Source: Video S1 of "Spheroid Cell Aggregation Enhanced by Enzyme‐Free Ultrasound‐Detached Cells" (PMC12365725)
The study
The authors compare two ways of lifting cultured cells off their dish, conventional trypsin (enzyme) and enzyme-free ultrasound vibration, and test how the choice affects spheroids (3D cell aggregates) made from those cells. This movie shows the trypsin condition, as printed in the frames; a companion movie shows the ultrasound condition.

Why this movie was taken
To follow a spheroid after it is placed on a fibrin gel, as a culture test alongside transplantation into rats. The cells are C2C12 mouse myoblasts, stained before detachment with a live-cell tracking dye (orange fluorescence, shown in red), so the signal marks the labelled cells. The spheroid sits on a fibrin-coated glass-bottom dish in medium with 10% serum at 37°C and 5% CO2. Single panel. Images were taken every hour for 25 h; the printed clock runs from t = 0 hr to t = 25 hr, while the methods say 1 to 25 h after transplantation. No scale bar is visible in the frames supplied.

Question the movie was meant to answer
What happens to the spheroid and its cells on fibrin gel over about a day?

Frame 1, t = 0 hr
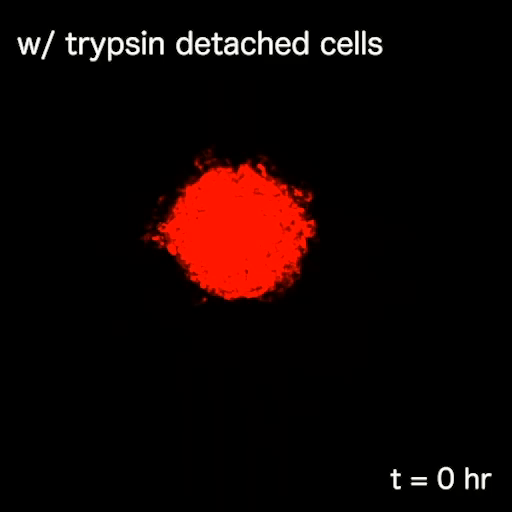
The system is a ball of C2C12 mouse myoblasts resting on fibrin, the clot protein that forms a provisional matrix in wounds. In such aggregates, cadherins join neighbouring cells and actomyosin tension keeps the mass compact. Fibrin, along with fibronectin and vitronectin from serum, offers the outer cells ligands for their integrins. If traction on the gel overcomes cohesion, cells spread and crawl outward; if cohesion wins, the ball stays round. Trypsin matters because it clips surface proteins, integrin α5 among them, and pericellular matrix. Most surface proteins return within about 8–24 h, though some losses may persist [PMC6820801], so a lasting effect could come from the proteins themselves or from how the spheroid assembled. The movie tests whether this spheroid attaches and releases cells, as a graft would need to do in tissue.

At the first time point the myoblasts are still one compact, roughly round aggregate, with no labelled cells out on the surrounding fibrin. The tracking dye saturates across the middle, so it reveals neither cell packing nor viability there. The margin is ragged, with cell-sized bumps and a few dimmer cells or fragments sitting just outside it. These could be loosely held cells, debris from handling, or the first cells gripping the gel, since imaging may have begun about an hour after placement. One frame cannot separate these.

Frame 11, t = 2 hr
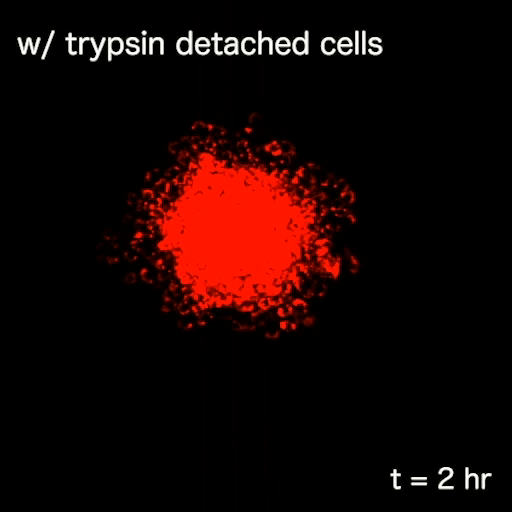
The outer myoblasts are leaving the spheroid and moving onto the fibrin, so traction on the gel is already overcoming cohesion at the rim. A sparse fringe of separate cells surrounds the aggregate by 1 h, and by 2 h it is wider and more populated on all sides, while the dense core keeps roughly its original size. Two hours is too short for division to build this fringe. Continued outward advance favours crawling, probably by integrin-anchored, actin-driven protrusions, over simple shedding, though slumping of loosely held cells could contribute. The earlier peripheral signal now looks more like first emigrants than debris.

The cells leave mostly as individuals or small clumps with gaps between them, suggesting that their cadherin contacts give way easily. Many appear as rings, probably because the dye fills cytoplasm around an unlabelled nucleus; thin protrusions may be too dim to see. Whether trypsin influenced this needs the companion movie.

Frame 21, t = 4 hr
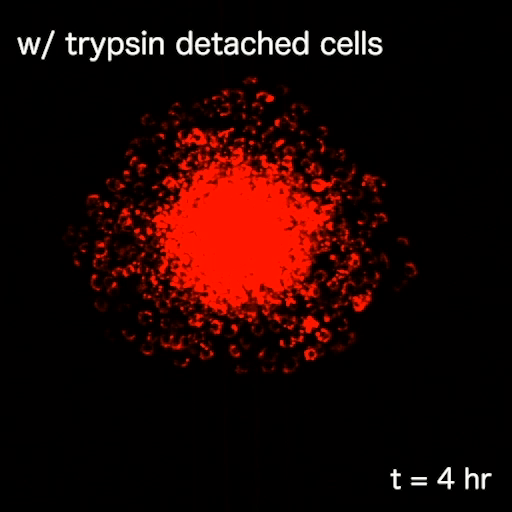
The myoblasts keep streaming out onto the fibrin, and migration is now spreading the graft as a broad, nearly even halo. The leading cells advance about three cell widths in two hours, at a similar pace in each hour. One bright clump on the flank appears to move outward while staying intact. Sustained progress makes active crawling more likely than a brief slump of loose cells, though hourly images cannot track most individuals.

The halo extends in all directions, so there is no sign of a single attractive source. Cells probably move from the crowded core toward open matrix, and in other mesenchymal cells, contact-triggered repolarisation (contact inhibition of locomotion) helps this dispersal. The widening gaps among the outer cells fit that idea but do not prove it.

The dense core has a looser edge yet keeps nearly the same footprint. Cells from higher layers may be settling to replace emigrants, but the saturated dye hides any loss of height.

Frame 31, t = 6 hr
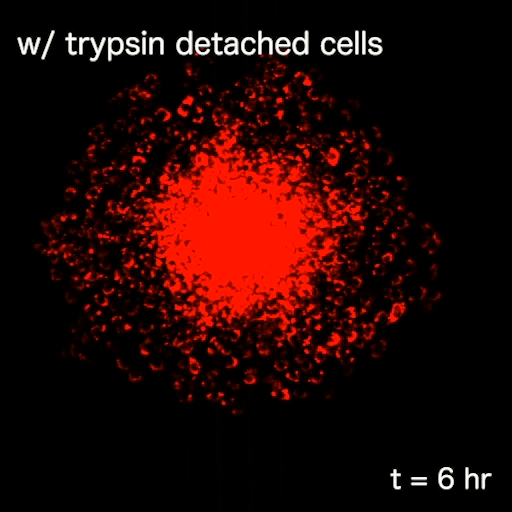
The spheroid is now feeding its halo from within: the outer myoblasts keep advancing over the fibrin while new emigrants fill the ground behind them. The front moves out roughly two to three cell widths on most sides in two hours, and the halo behind it stays populated instead of thinning into an empty ring. C2C12 cells usually take well over half a day to double, so the core must supply most of these cells.

The bright clump on the flank can be followed hour by hour and travels outward intact, keeping pace with the front. Some cell contacts therefore survive the traction of crawling.

The core's sharp border has become a graded, porous zone, with small dark gaps appearing inside it. Its cells are probably losing neighbours and settling into a thinner, wider mound, as in wetting of other aggregates on adhesive surfaces. A focus change could contribute, and the saturated dye still hides height.

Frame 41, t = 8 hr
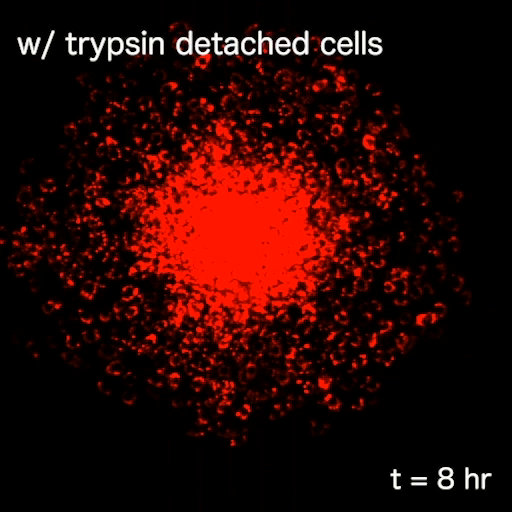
The myoblasts are still dispersing, and cells within the halo now move outward along with those at its edge. The front gains another two to three cell widths in two hours. One bright ring-shaped cell well behind it travels outward by a little over one cell width each hour on a nearly straight path. The flank clump also moves out again, still together. No scale bar is given; if that cell is about 15–20 µm wide, it covers roughly 20–25 µm an hour. That is faster than the 11–14 µm/h at which C2C12 migrate into a scratch wound [PMC12717140], but plausible for single cells with open gel ahead. The open gaps between outer cells make simple pushing from behind unlikely, so each cell is probably pulling itself along the fibrin, with crowding behind it biasing its direction.

The core is loosening more deeply. Small dark gaps now spread through its outer third and dot its middle, and its solid part has shrunk slightly as the porous zone widens. Cells there are probably thinning out faster than they are replaced, though the saturated dye still hides how many layers remain.

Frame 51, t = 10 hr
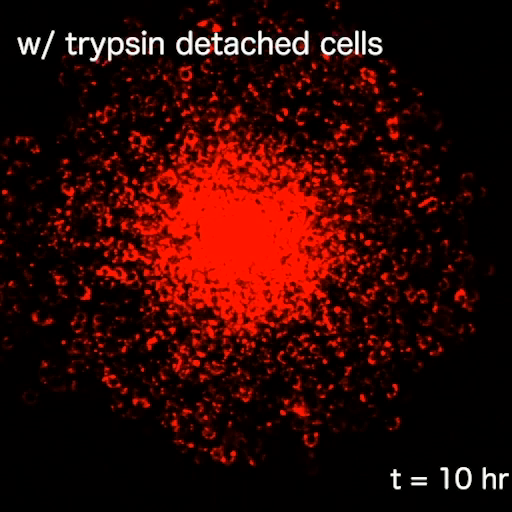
The myoblasts keep spreading over the fibrin while the reservoir feeding them loosens. The saturated core has shrunk and its porous skirt has widened, with gaps that mostly separate single cells or short chains. The halo around it stays populated. Outer core cells are therefore probably leaving faster than others settle in behind them, as the mound thins, though saturation still hides its height.

The front gains about two cell widths over two hours where its edge is visible, close to its earlier pace. The bright ring-shaped cell also continues outward, but drops to nearer one cell width per hour. One cell slowing while the front does not points to variation between individual crawlers, or a brief pause in one, more than a change in the drive to disperse. The flank clump's probable successor is smaller, so it may have shed cells or partly left focus.

Some emigrants have reached the field's edge, so their front can no longer be measured on those sides.

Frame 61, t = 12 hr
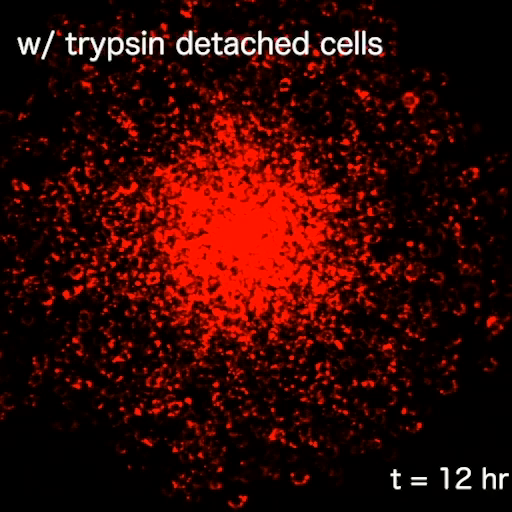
The spheroid's core is coming apart into a loose sheet of cells while its emigrants keep crawling outward. At 11 h narrow, branching clefts cut into the dense mass. By 12 h cell-sized gaps pepper nearly all of it, and the solid patch left at the centre covers a little over half its 10 h area. The clefts do not persist as fixed cracks, so cells are probably exchanging neighbours as they move apart, with cohesion giving way throughout the mound. Signal now drops low enough to reveal gaps, which suggests fewer overlying layers, though focus could contribute.

Where the margin is still in view, the front gains about two cell widths in two hours. Bright cells at the edge and one small clump move outward by about one to one and a half cell widths per hour. Some division is now plausible, but no mitosis can be identified, and dispersal alone can explain the change.

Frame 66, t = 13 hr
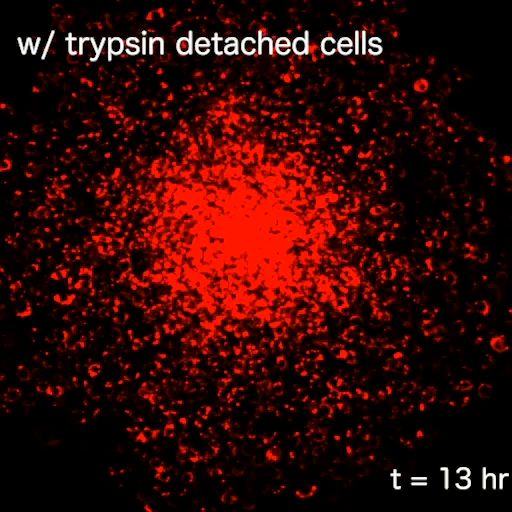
The myoblasts keep crawling outward while the last solid part of the spheroid loosens. The bright ring-shaped cell at the rim moves out a little over one cell width in the hour. At 12 h it had a small projection or attached fragment on its core-facing side; by 13 h that is gone and the cell looks round. It may have retracted a trailing tail, as crawling cells do, or parted from a neighbour. Rounding before division is also possible, but no daughters are visible.

A bright cell farther round the rim, if it is the same one, moves obliquely rather than straight out. That fits individual wandering with an outward bias better than uniform pushing from behind.

In the core, gaps lengthen and join into short winding channels, and the solid patch shrinks modestly with a more irregular edge. The cells there are probably still exchanging neighbours and thinning into fewer layers, at a pace similar to before, though saturation still hides how many remain.

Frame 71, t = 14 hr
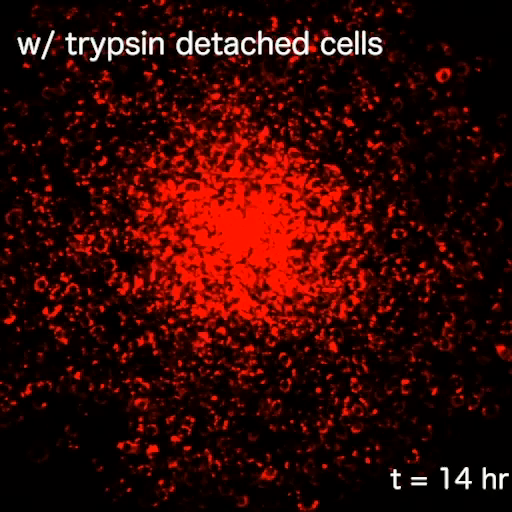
The myoblasts keep leaving the spheroid and crawling over fibrin, with no sign yet that the core is running out of emigrants. The bright ring-shaped rim cell moves out about one and a half cell widths, still single, slightly elongated and with a dark centre. This weakens the pre-division reading I left open at 13 h, since a myoblast usually completes mitosis within about an hour, and favours tail retraction or parting from a neighbour. Other bright cells on the far flank and at the lower rim go out roughly one cell width. The obliquely moving cell shifts less and now looks tapered, so speed and heading probably vary from cell to cell.

In the core, gaps reach closer to the centre and the dense patch loses about a fifth of its area in the hour, while the zone around it grows more porous. Its cells are probably still sliding apart and settling onto the gel, although loss of dye brightness or a focus shift could also open apparent gaps.

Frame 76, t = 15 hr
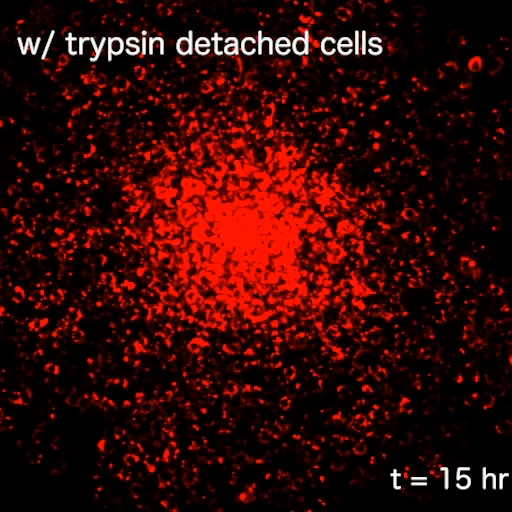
The myoblasts are still crawling away from the spheroid, and tracked cells at the rim have not slowed as the ground around them empties. The bright ring-shaped rim cell moves out about two of its own widths, a little faster than in the last hour, and now looks drop-shaped. That is about twice the average outward drift of the halo behind it. A dimmer ring-shaped cell less than a cell width beyond it advances in step, as it has for the last few hours, so the two may be following the same path or keeping a loose contact too thin to see. Cells on the opposite flank also shift outward, so stage drift cannot explain the movement. Continued travel where neighbours are sparse suggests persistent, polarised crawling rather than crowding alone.

Within the core, the dense patch loses perhaps a sixth of its area, and several ring-shaped cells can now be picked out at its margin, with darker gaps between them. The mound there is probably down to fewer overlapping layers, although sharper focus or lighter compression could also make cells easier to resolve.

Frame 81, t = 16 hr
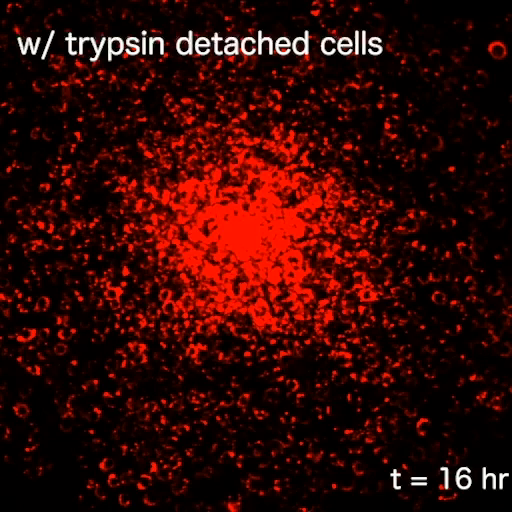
The spheroid is still dismantling from within while its emigrants travel outward over the fibrin. The dense heart of the core shrinks at much the same pace as in the last hour: winding gaps cut into its flanks, and ring-shaped cells stand out where signal was continuous at 15 h. Neighbours are probably separating and overlapping layers thinning, with too few cells settling in to keep the centre packed, though focus or weaker dye signal could exaggerate this.

The bright rim cell moves out more than one and a half cell widths and changes from a drop to a smooth, round ring. It may have retracted a tail, or rounded up, or sit slightly out of focus; no daughters are visible. Its dimmer companion, which was just ahead of it, has probably passed out of the field. Probable matches on the opposite flank and lower rim also go outward by about one cell width. I have treated this motion as crawling, but such round shapes show no protrusions, so passive carriage by a deforming gel remains possible.

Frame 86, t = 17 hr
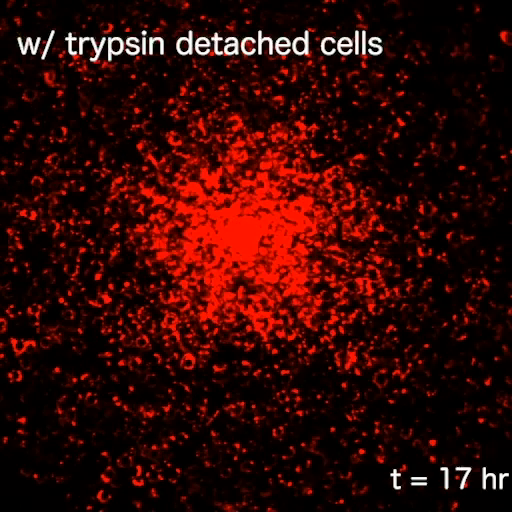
The spheroid keeps loosening, but its innermost solid heart changes little this hour while the dense zone around it thins, so cells around the heart are rearranging faster than the heart itself is dispersing. The solid patch keeps roughly its size, while a gap opens against one flank and a larger one below it; elsewhere some earlier gaps close. That turnover suggests neighbour exchange within a thinning mound, though saturation still hides how many layers remain.

The bright rim cell, if correctly matched, moves out by about its own width and now straddles the field's edge. Only part of its ring remains in view, so its smaller, filled look says nothing about contraction. A probable match at the lower rim goes out about one and a half cell widths. With one of the two cells cut off, this comparison cannot settle whether a deforming gel carries cells. The rim cell's earlier speed, well above the average outward drift of the halo, is better evidence for individual crawling, though uneven gel deformation remains possible.

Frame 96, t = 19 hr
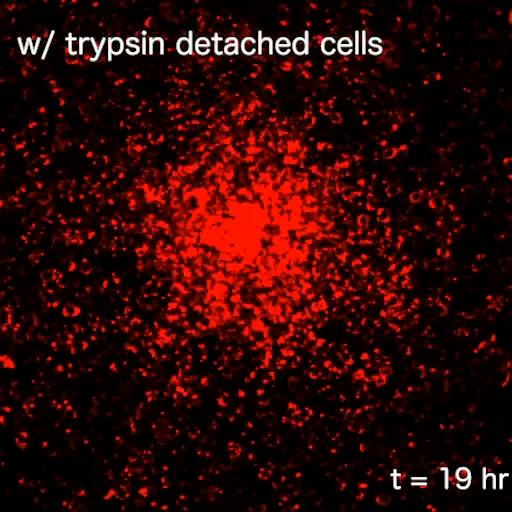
The spheroid now loosens mainly around its heart, which still holds together, so cells nearer the open gel are probably leaving while the most crowded ones stay hemmed in by neighbours. Between 17 and 19 h the solid patch does not shrink and may widen slightly, but a cell-sized gap opens on one flank and the skirt around it becomes sparser. That persistence fits a thicker remnant or stronger remaining cohesion there; dye saturation cannot tell these apart.

At the heart's shoulder, signal that was patchy becomes a ring at 18 h and an open arc at 19 h, probably cells briefly surrounding a gap. Below the core, an emptier pocket is partly repopulated by 19 h, with a short chain of cells reaching outward, so dispersal is uneven and locally replenished.

The bright rim cell slips along and out of the field's edge. A clump on the opposite flank moves outward by about one cell width per hour while becoming more compact, so emigration continues.

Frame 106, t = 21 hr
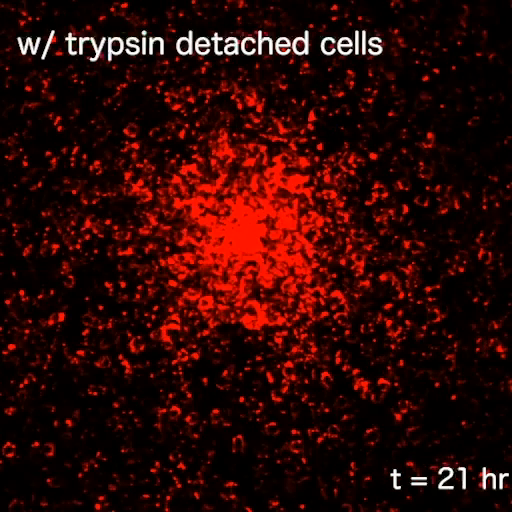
Dispersal slackens near the core in these two hours even as the spheroid's heart gives way. Among halo cells close to the core, average outward drift falls to about zero from roughly two thirds of a cell width per hour between 14 and 19 h; farther out, net outward movement still appears, less evenly. Cells may be losing the crowding that biased them outward, spreading and adhering more firmly, or running short of emigrants behind them. A probable match for a lower-flank clump moves outward only about one cell width in two hours, which fits.

The heart's solid patch shrinks clearly by 20 h, most visibly where its broad shoulder breaks into separate cells, then changes less by 21 h as its border becomes more ragged. Arcs and rings of cells stand out around it, which suggests fewer overlapping layers as crowded cells gain room to slide apart. A focus shift could exaggerate this.

The chain reaching outward below the core is no longer recognisable, and the pocket there empties again by 21 h. Beside that pocket, a bright clump becomes a large ring and then a crescent, with little net outward movement if it is the same group. It may be rearranging rather than emigrating.

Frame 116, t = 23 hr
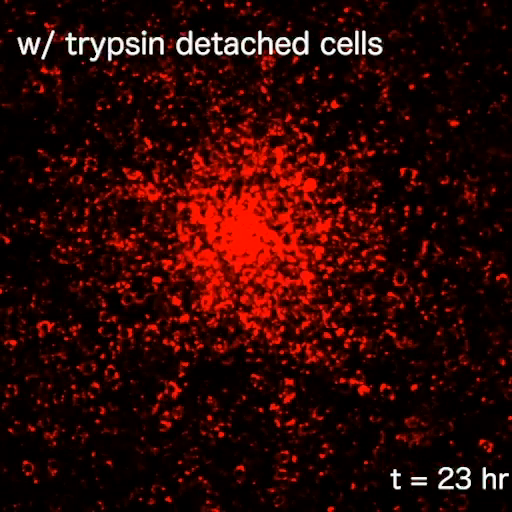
The spheroid's heart stops dispersing over these two hours, and the halo close to it still shows no net outward drift, so the whole central region is now rearranging more than spreading. The saturated patch keeps about its 21 h size and may widen a little. A crowded, probably still layered remnant persists.

Around it, the large arcs and crescent seen at 21 h break up through 22 h, leaving finer, more evenly spaced cells by 23 h. The lower margin of this skirt reaches about one cell width farther into the empty pocket at 23 h, but only its sparse outer fringe moves; its denser edge stays put. Separating neighbours may be crawling into free space, though a focus change could produce the same look.

Elsewhere the myoblasts are also less mobile. A clump on the lower flank barely moves, and a bright round body on the core's shoulder, distinct by 22 h, stays in place. It could be a rounded cell or small cluster; no daughters are visible. The outer halo looks slightly sparser and dimmer, from emigration, dye loss or focus.

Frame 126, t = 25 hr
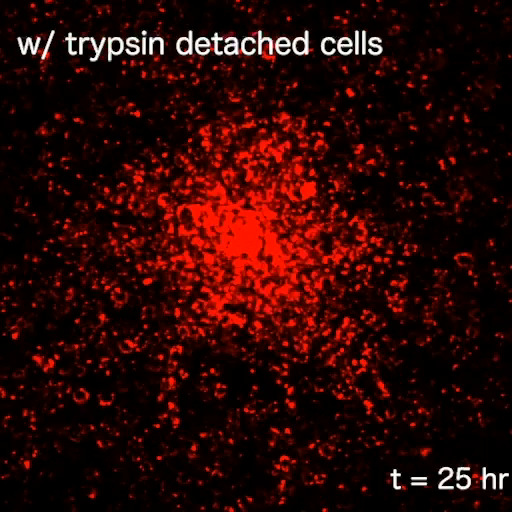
The myoblasts end the day dispersing only slowly, and the spheroid has not fully dissolved. Outward drift in the halo stays weak and uneven. The dense heart roughly holds its size through 24 h, then loses about a fifth of its area by 25 h as a narrow cleft cuts into its lower flank. On the opposite shoulder, cells surround a gap that is clearest at 25 h, so neighbours are probably still exchanging contacts around a remnant of unknown depth.

The fringe that reached into the empty pocket at 23 h did not hold: that margin is back by 24 h and stays there, through cell rearrangement or focus. Beside it, cells line up in short outward chains, perhaps following one another or keeping loose contacts. A probable ring-shaped cell on the far flank moves outward about one cell width in the last hour, so some individuals still travel, while the bright body on the shoulder barely moves.

Over 25 h, fibrin therefore supported extensive emigration, fastest in the first half of the day. The dye reveals neither viability nor differentiation, and judging trypsin's effect needs the ultrasound movie.

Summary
A myoblast spheroid stays round while cell-cell adhesion and cortical tension outweigh its grip on the substrate. On fibrin, that balance tips early. At 0 h the cells form one compact ball; by 2 h outer cells have moved onto the gel on all sides, probably by integrin-based traction. Through 8 h a broad halo advances about one to one and a half cell widths per hour, replenished from the core, which keeps nearly its original footprint. This is too fast for division alone to explain.

From 8 to 12 h gaps spread through the core, and by 14 h a porous skirt surrounds a much smaller solid patch. Its cells probably exchange neighbours and settle into fewer layers. Emigrants reach the field's edge on some sides by about 10 h and keep moving outward. From about 19 h the outward drift fades: near the core it falls to about zero for several hours, and farther out it becomes weak and uneven. The dense heart shrinks unevenly, to about half its 17 h area by 25 h, leaving a small remnant in a sparse field of cells. Dye saturation hides its depth.

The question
On fibrin, the trypsin-condition spheroid attaches, releases cells in all directions, and loosens from a compact ball into a dispersed population around a small dense remnant. The movie shows this clearly: compare 0 h (compact), 8 h (wide halo, dense core), 14 h (porous core) and 25 h (remnant).

The fuller question is answered only partly. Cells leave the field, so final spread cannot be measured, and the dye does not establish viability, division or differentiation. Height loss and crawling are inferred, since protrusions and layers are not resolved. In the companion ultrasound movie cells also spread in all directions, and the dense core falls to half its starting area about two hours sooner (13 h against 15 h) and leaves less of a remnant. That spheroid starts about a third smaller in area, and each movie shows one spheroid, so this difference cannot yet be assigned to trypsin.

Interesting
1. The solid heart outlasts the loosening around it: its strictly solid patch barely changes from 17 to 19 h while the surrounding dense zone thins, and a remnant survives to 25 h. It could be trapped by crowding, more cohesive, or damaged and immobile. Its persistence is fairly certain; the cause is not. Confocal stacks with N-cadherin, viability and hypoxia markers would separate these.

2. Many emigrants look like round rings, with no visible protrusions. They may crawl with thin, unresolved lamellipodia, or a deforming gel may carry some. Unequal displacements, including a rim cell that outpaced the halo's average about twofold at 15 h, moderately favour crawling. Beads in the fibrin, a membrane or actin reporter, and integrin blockade would test this.

3. Dispersal slows and becomes uneven late. Near the core net outward drift is lost at about 19 h, and the sparse pocket below the core, partly refilled at 18–19 h, stays empty from 21 to 25 h, bordered by short outward chains. Fewer emigrants, weaker crowding, firmer adhesion or dye and focus loss could explain the slowing; aligned fibrin, local fibrinolysis or poor adhesion could explain the pocket. The slowing and pocket are fairly clear, but true chains could be chance alignments. Labelled fibrin, frequent cell tracking over a wider field and a plasmin inhibitor such as aprotinin would help, with replicates to check recurrence.

